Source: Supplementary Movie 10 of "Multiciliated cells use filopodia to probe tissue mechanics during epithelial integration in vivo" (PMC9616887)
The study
The authors film multiciliated cell precursors as they move up into the overlying sheet of goblet cells in live Xenopus laevis embryos, and combine imaging, laser cutting, perturbations and a vertex model to study the mechanics between the incoming cells and the sheet.

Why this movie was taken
It belongs to a control testing whether junctional myosin II signal can stand in for junction tension. A pulsed 532 nm laser is aimed at a junction between goblet cells in an embryo (stage 16 to 20 for these experiments), imaged by spinning disk confocal; vertex positions are then tracked by hand. The only marker is SF9-3xGFP, an intrabody for non-muscle myosin II A, shown in a fire colour scale (dark blue low, yellow high). Single panel, 48 frames, clock printed from 0 to 24 sec. Scale bar 10 µm. The caption does not say which junction is targeted or whether the first frame precedes the cut.

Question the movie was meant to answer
What, if anything, happens to the targeted junction, its vertices and the myosin II signal after the laser cut?

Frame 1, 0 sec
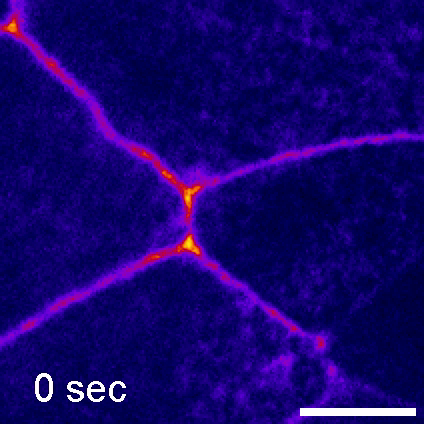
Four goblet cells of the Xenopus surface epithelium meet here, two of them sharing a short junction about 4-5 µm long whose ends are tricellular vertices with the other two. In epithelia generally, non-muscle myosin II pulls on actin filaments anchored to cadherin adhesions, so each junction behaves like a contractile cable and each vertex sits where the pulls of its junctions and the resistance of the cell cortices balance. Cutting a junction removes one pull. If it was under tension, its vertices should spring apart within seconds, with an initial speed set by tension relative to viscous drag. The test is whether the SF9 intrabody signal, which reports where myosin IIA sits rather than the force it makes, predicts that recoil.

The network looks continuous, with no wound or gap in the sheet. Myosin IIA is densest at the two central vertices and beaded along the junctions, probably as clustered actomyosin; the junction leaving the upper vertex to the right carries less than its neighbour to the left. Fainter patches lie over the apical cortices. The short junction dims just above its lower vertex, which could be natural unevenness or early laser damage. It is a plausible target, but one frame cannot settle this, or reveal tension.

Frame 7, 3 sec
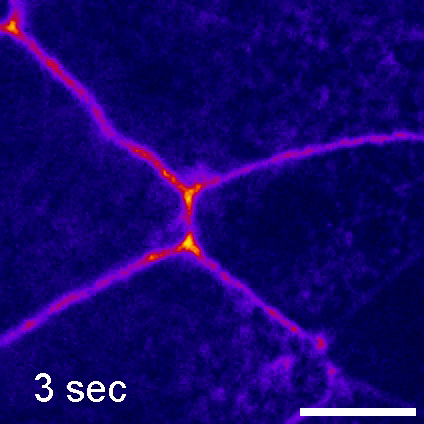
The junctional network holds a steady mechanical balance over these 3 seconds. Both central vertices keep their positions, the short junction between them keeps its length, and none of the four longer junctions bends or slackens. A junction cut under tension would be expected to pull apart within this time, so the cut has probably not happened yet and these frames serve as a pre-cut baseline. A cut on a junction carrying almost no tension could look similar, because a labelled cortex might still bridge it; the unbroken myosin therefore supports a baseline but does not prove one.

Myosin IIA stays concentrated at the vertices, and its beads along the junctions barely shift, as expected if these clusters turn over more slowly than a few seconds. The fainter cortical patches, including one in the left goblet cell beside the short junction, only flicker. The dim stretch above the lower vertex neither widens nor deepens, so it is more likely natural unevenness than the early laser damage I considered earlier.

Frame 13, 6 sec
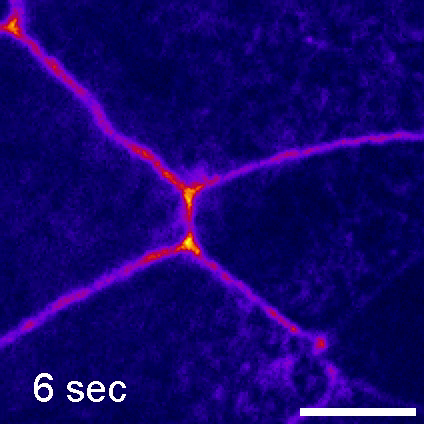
The goblet cell sheet stays in the same mechanical balance, with no sign of a cut through 6 sec. Both central vertices hold their places, the short junction between them keeps its length, and myosin IIA remains continuous along every junction. The bead of myosin just left of the lower vertex brightens and fades from moment to moment without a trend, so it gives no evidence of recruitment or loss. The dim stretch above that vertex also persists unchanged, which further supports natural unevenness.

Six seconds of stillness make a useful baseline: any later recoil should stand out clearly from these nearly motionless vertices. Stillness does not mean slack, because balanced pulls produce no movement. The junction running right from the upper vertex keeps its gentle bow; its lower myosin might go with lower tension, but a pressure difference between the cells it separates could also curve it, and only a cut would test its tension directly.

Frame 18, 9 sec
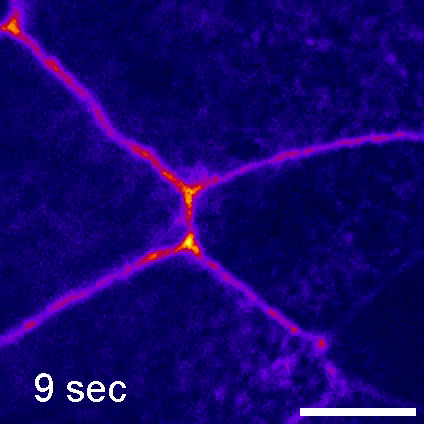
The goblet cells remain in mechanical balance through 9 sec, and no junction shows a cut. Both central vertices stay where they were, the short junction between them neither lengthens nor shortens, and myosin IIA runs unbroken along all four longer junctions. The bead beside the lower vertex, on the junction running left, again shifts in brightness only as much as it does between neighbouring frames, so I read no recruitment into it.

With about nine seconds of stillness, spontaneous contraction or vertex drift on this timescale looks negligible, so a sudden vertex displacement later could be attributed to the laser with some confidence. The persistent bend in the left junction from the upper vertex also shows no straightening, so its pull is probably not changing measurably. None of this yet tells us how tension relates to the uneven myosin levels.

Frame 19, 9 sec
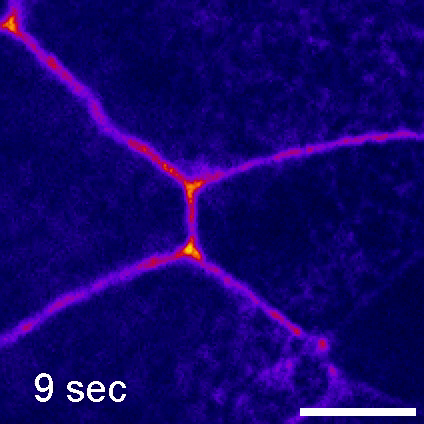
The short junction between the two central vertices has just lost its hold, and the goblet cells around it are recoiling. In about half a second its vertices jump apart in opposite directions, stretching it from about 4.5 to 5.5 µm, a separation of roughly 2 µm/s or more. After nine still seconds, this sudden jump points to the laser cut and supports my guess about the target. The junction was therefore under tension, and its neighbours' pull now exceeds what remains. The vertex at the far lower right barely moves, so drift cannot explain the separation.

The left goblet cell loses more than half the signal of the apical myosin patch beside the short junction in this same step, with a smaller loss on the right side, while distant cortex hardly changes. The laser has probably cut or bleached nearby apical cortex too. In the Xenopus animal cap that medial-apical network stores tension [PMC6424563], so its loss may contribute to the recoil.

Myosin IIA still forms a thin, continuous line between the vertices, about 10-15% dimmer along its length, which stretching by a quarter could explain without much loss. The laser may have severed load-bearing actomyosin while sparing enough labelled cortex to bridge the junction.

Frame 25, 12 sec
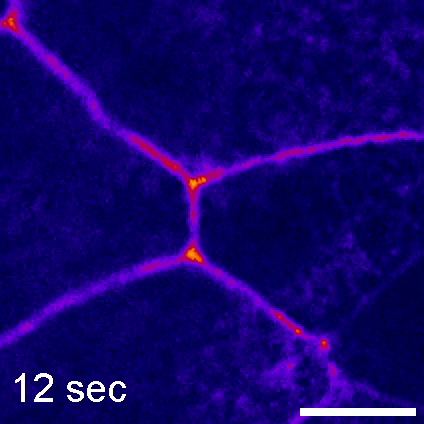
The goblet cells are relaxing toward a new force balance, and the recoil is slowing. The short junction lengthens from about 5.5 to 6.2 µm, with most of that gain in the first second, then slows to about 0.1 µm/s. Its two vertices keep separating along the junction's own line. A fast start followed by a creep is what a viscoelastic sheet should show: the neighbouring junctions' unopposed pull is spent against cytoplasmic and cortical drag, and elastic resistance grows as the cells deform. The initial speed is therefore the better readout of tension, since the final distance also depends on stiffness.

Myosin IIA still spans the stretched junction, with no gap and no build-up that would suggest repair, and the lost apical patch in the left goblet cell has not returned. At the upper vertex, the densest myosin now extends toward the right-hand junction, probably as the vertex is reshaped by the new pulls. The lower vertex and both left-hand junctions dim, as does the distant upper-left vertex, while the right-hand junction keeps its signal. General bleaching should dim all of them, so the left side has more likely slipped slightly out of focus, perhaps with some local myosin loss near the lower vertex.

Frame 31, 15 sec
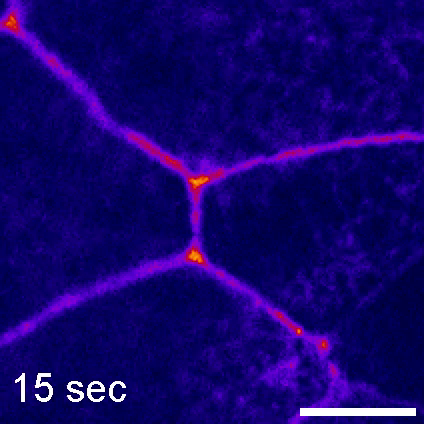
The goblet cells are now in the slow tail of the recoil. The short junction gains only about 0.3 µm over these 3 seconds, reaching roughly 6.4-6.5 µm, compared with about 1 µm almost at once after the apparent cut. The fast elastic release is over, leaving viscous creep of the junctions and apical cortices at a little under 0.1 µm/s. Both central vertices also edge about 0.2-0.3 µm toward the right-hand goblet cell, while the distant vertices and the surrounding apical cortices move less than 0.1 µm. Whole-sheet drift is therefore too small to explain it; an uneven pull from the two sides, after the left cell lost its apical myosin patch, is possible.

Myosin IIA stays dense at both vertices and still bridges the stretched junction, thinnest just above the lower vertex. Nothing suggests a repair response, which in other epithelia usually takes tens of seconds or longer. The myosin-rich stretch left of the lower vertex fades further while the vertices hold their signal; local spreading of myosin or a small focus change could explain it.

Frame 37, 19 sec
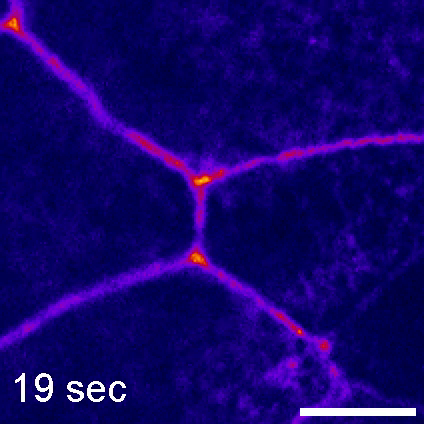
The goblet cells keep creeping at an almost constant rate. The short junction gains a further 0.3 µm or so in this interval, ending near 6.7 µm, as much as in the 3 seconds before, so no plateau is in sight. The fast phase ended long ago, yet the pulls of the neighbouring junctions still exceed what resists them. Steady creep of this kind is expected if cross-linked cortical actomyosin yields slowly under a sustained load rather than acting only as a spring that stops at a new length.

The junction also keeps shifting sideways as it lengthens. The upper vertex moves about 0.3-0.4 µm toward the right-hand junction and the lower vertex follows by about 0.2 µm, while the distant vertices and surrounding cortices shift by about 0.15 µm or less. Drift does not account for all of this. A slight imbalance between the left and right pulls is possible, as is slow shape change in the flanking cells.

Myosin IIA still bridges the junction and stays dense at both vertices. The junction left of the lower vertex has stopped fading appreciably, which argues against continuing myosin loss there.

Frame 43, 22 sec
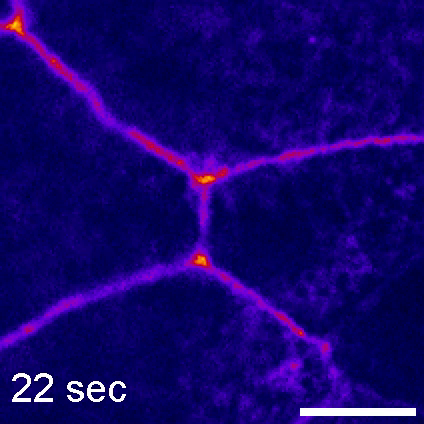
The goblet cells are still creeping at the same steady rate. The short junction lengthens by roughly 0.3 µm to about 7.0 µm, matching the previous two intervals, so the sheet has not yet reached a new force balance and its cortical actomyosin probably keeps yielding under the neighbours' pull.

Both central vertices move another 0.3-0.4 µm toward the right-hand goblet cell. The distant upper-left vertex now moves the same way by about 0.2 µm and the lower-right one by about 0.1 µm, while the apical cortices around them shift 0.2 µm or less. Some whole-sheet drift has therefore joined in, but the cut junction still outruns it, which keeps unequal left and right pulls possible.

Myosin IIA on the short junction thins a little further but still bridges it, while both its vertices stay dense. A faint fan of cortical myosin now shows in the left goblet cell beside the upper vertex. The long junction to the upper left brightens along with its far vertex, whereas the lower-right vertex dims. A slight tilt in focus probably explains that contrast better than recruitment, and could also bring the fan into view. No repair-like accumulation appears on the stretched junction itself.

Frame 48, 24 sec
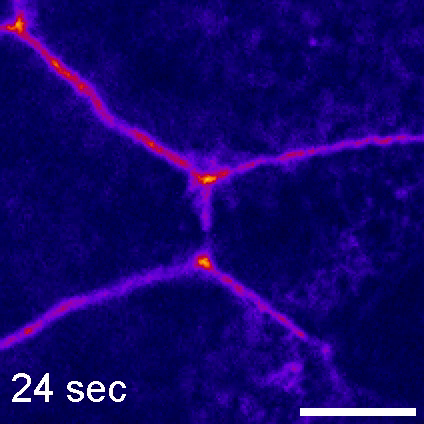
The cut junction is still yielding slowly as the movie ends: it gains about 0.2 µm, reaching roughly 7.2 µm from an original 4.5, so the goblet cells never quite reach a plateau here. Its myosin IIA line now thins almost to background just above the lower vertex, a near-break in a strand that had bridged the junction since the recoil. Continued stretching has probably diluted the remaining cortex at its thinnest point, though focus loss could contribute: the lower-right vertex fades further while the long upper-left junction brightens, as a slight focal tilt would produce.

Both central vertices keep dense myosin IIA. None accumulates on the stretched junction, so no repair is visible there within about 15 seconds of the apparent cut; the faint fan of cortical myosin by the upper vertex, on its left side, persists, which could be an early response or the same tilt. The early, fast separation shows that this junction, perhaps with the apical cortex beside it, carried tension. Whether myosin level predicts tension needs initial recoil speeds from many junctions with different pre-cut signals; this one cut cannot settle it.

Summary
Goblet cells hold their sheet in balance: in epithelia generally, actomyosin along junctions pulls on the vertices where cells meet, and drag and cortical stiffness resist. Here that balance held until about 9 sec. Two central vertices stayed still, joined by a short junction of about 4.4 µm, and SF9 showed myosin IIA dense at both. At about 9 sec, presumably when the laser cut, the vertices sprang apart along the junction's line at 2 µm/s or more, and a patch of apical myosin in the left cell beside the junction lost over half its signal in the same step. The junction reached about 5.5 µm almost at once, 6.2 by 12 sec, 6.7 by 19 sec and 7.1–7.2 by 24 sec. A release mostly over within a second, then near-steady creep of about 0.1 µm/s, fits a viscoelastic sheet losing one pull while its neighbours keep pulling. Myosin IIA thinned progressively along the stretched junction but bridged it until a near-break at 24 sec. The vertices stayed myosin-rich, and no repair-like accumulation appeared on the junction in the 15 seconds after recoil.

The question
The movie answers clearly for the vertices and partly for myosin. The still baseline at 0 and 6 sec, then the longer junction at 12, 19 and 24 sec, show that the short junction lengthened by roughly 60% as its vertices separated. That size is ordinary: cut junctions in the Xenopus animal cap recoil about 2.8 µm in 18 sec [PMC6424563]. The junction therefore carried tension and was almost certainly the target, although the laser pulse itself is not visible; the damaged cortex beside it may have added to the pull. Myosin IIA dimmed along the junction, only slightly at the cut itself, about as stretching would predict, then gradually to a near-gap at 24 sec; dilution, damage, bleaching and focus cannot be separated. The vertices stayed the densest sites, though the lower one lost about a quarter of its peak signal. One cut cannot show whether myosin level predicts tension; that needs initial recoil speeds from many junctions.

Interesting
Both central vertices move toward the right-hand goblet cell, by about 1.3–1.7 µm, against 0.4–0.5 µm for the visible distant vertices, so whole-sheet drift explains only part. The left cell's lost apical patch may have removed a pull from that side, or the right-hand cell's junctions may pull harder. Moderate confidence; cut the cortex alone, cut the flanking junctions and track vertices over a wider field.

The junction left of the lower vertex loses its bright myosin stretch after the cut, falling by about half and not recovering, while its far end dims and then recovers by 24 sec. Focus probably explains the far end; near the vertex myosin may disperse when load changes. Low to moderate confidence; repeat with z-stacks, a membrane reference and off-junction laser controls.

The near-break at 24 sec lies just above the lower vertex, where myosin was already sparse at 0 sec and thinned steadily after the cut. A weak site may yield under stretch, or the laser may have hit there. Low confidence; record the aim point and image actin and cadherin.

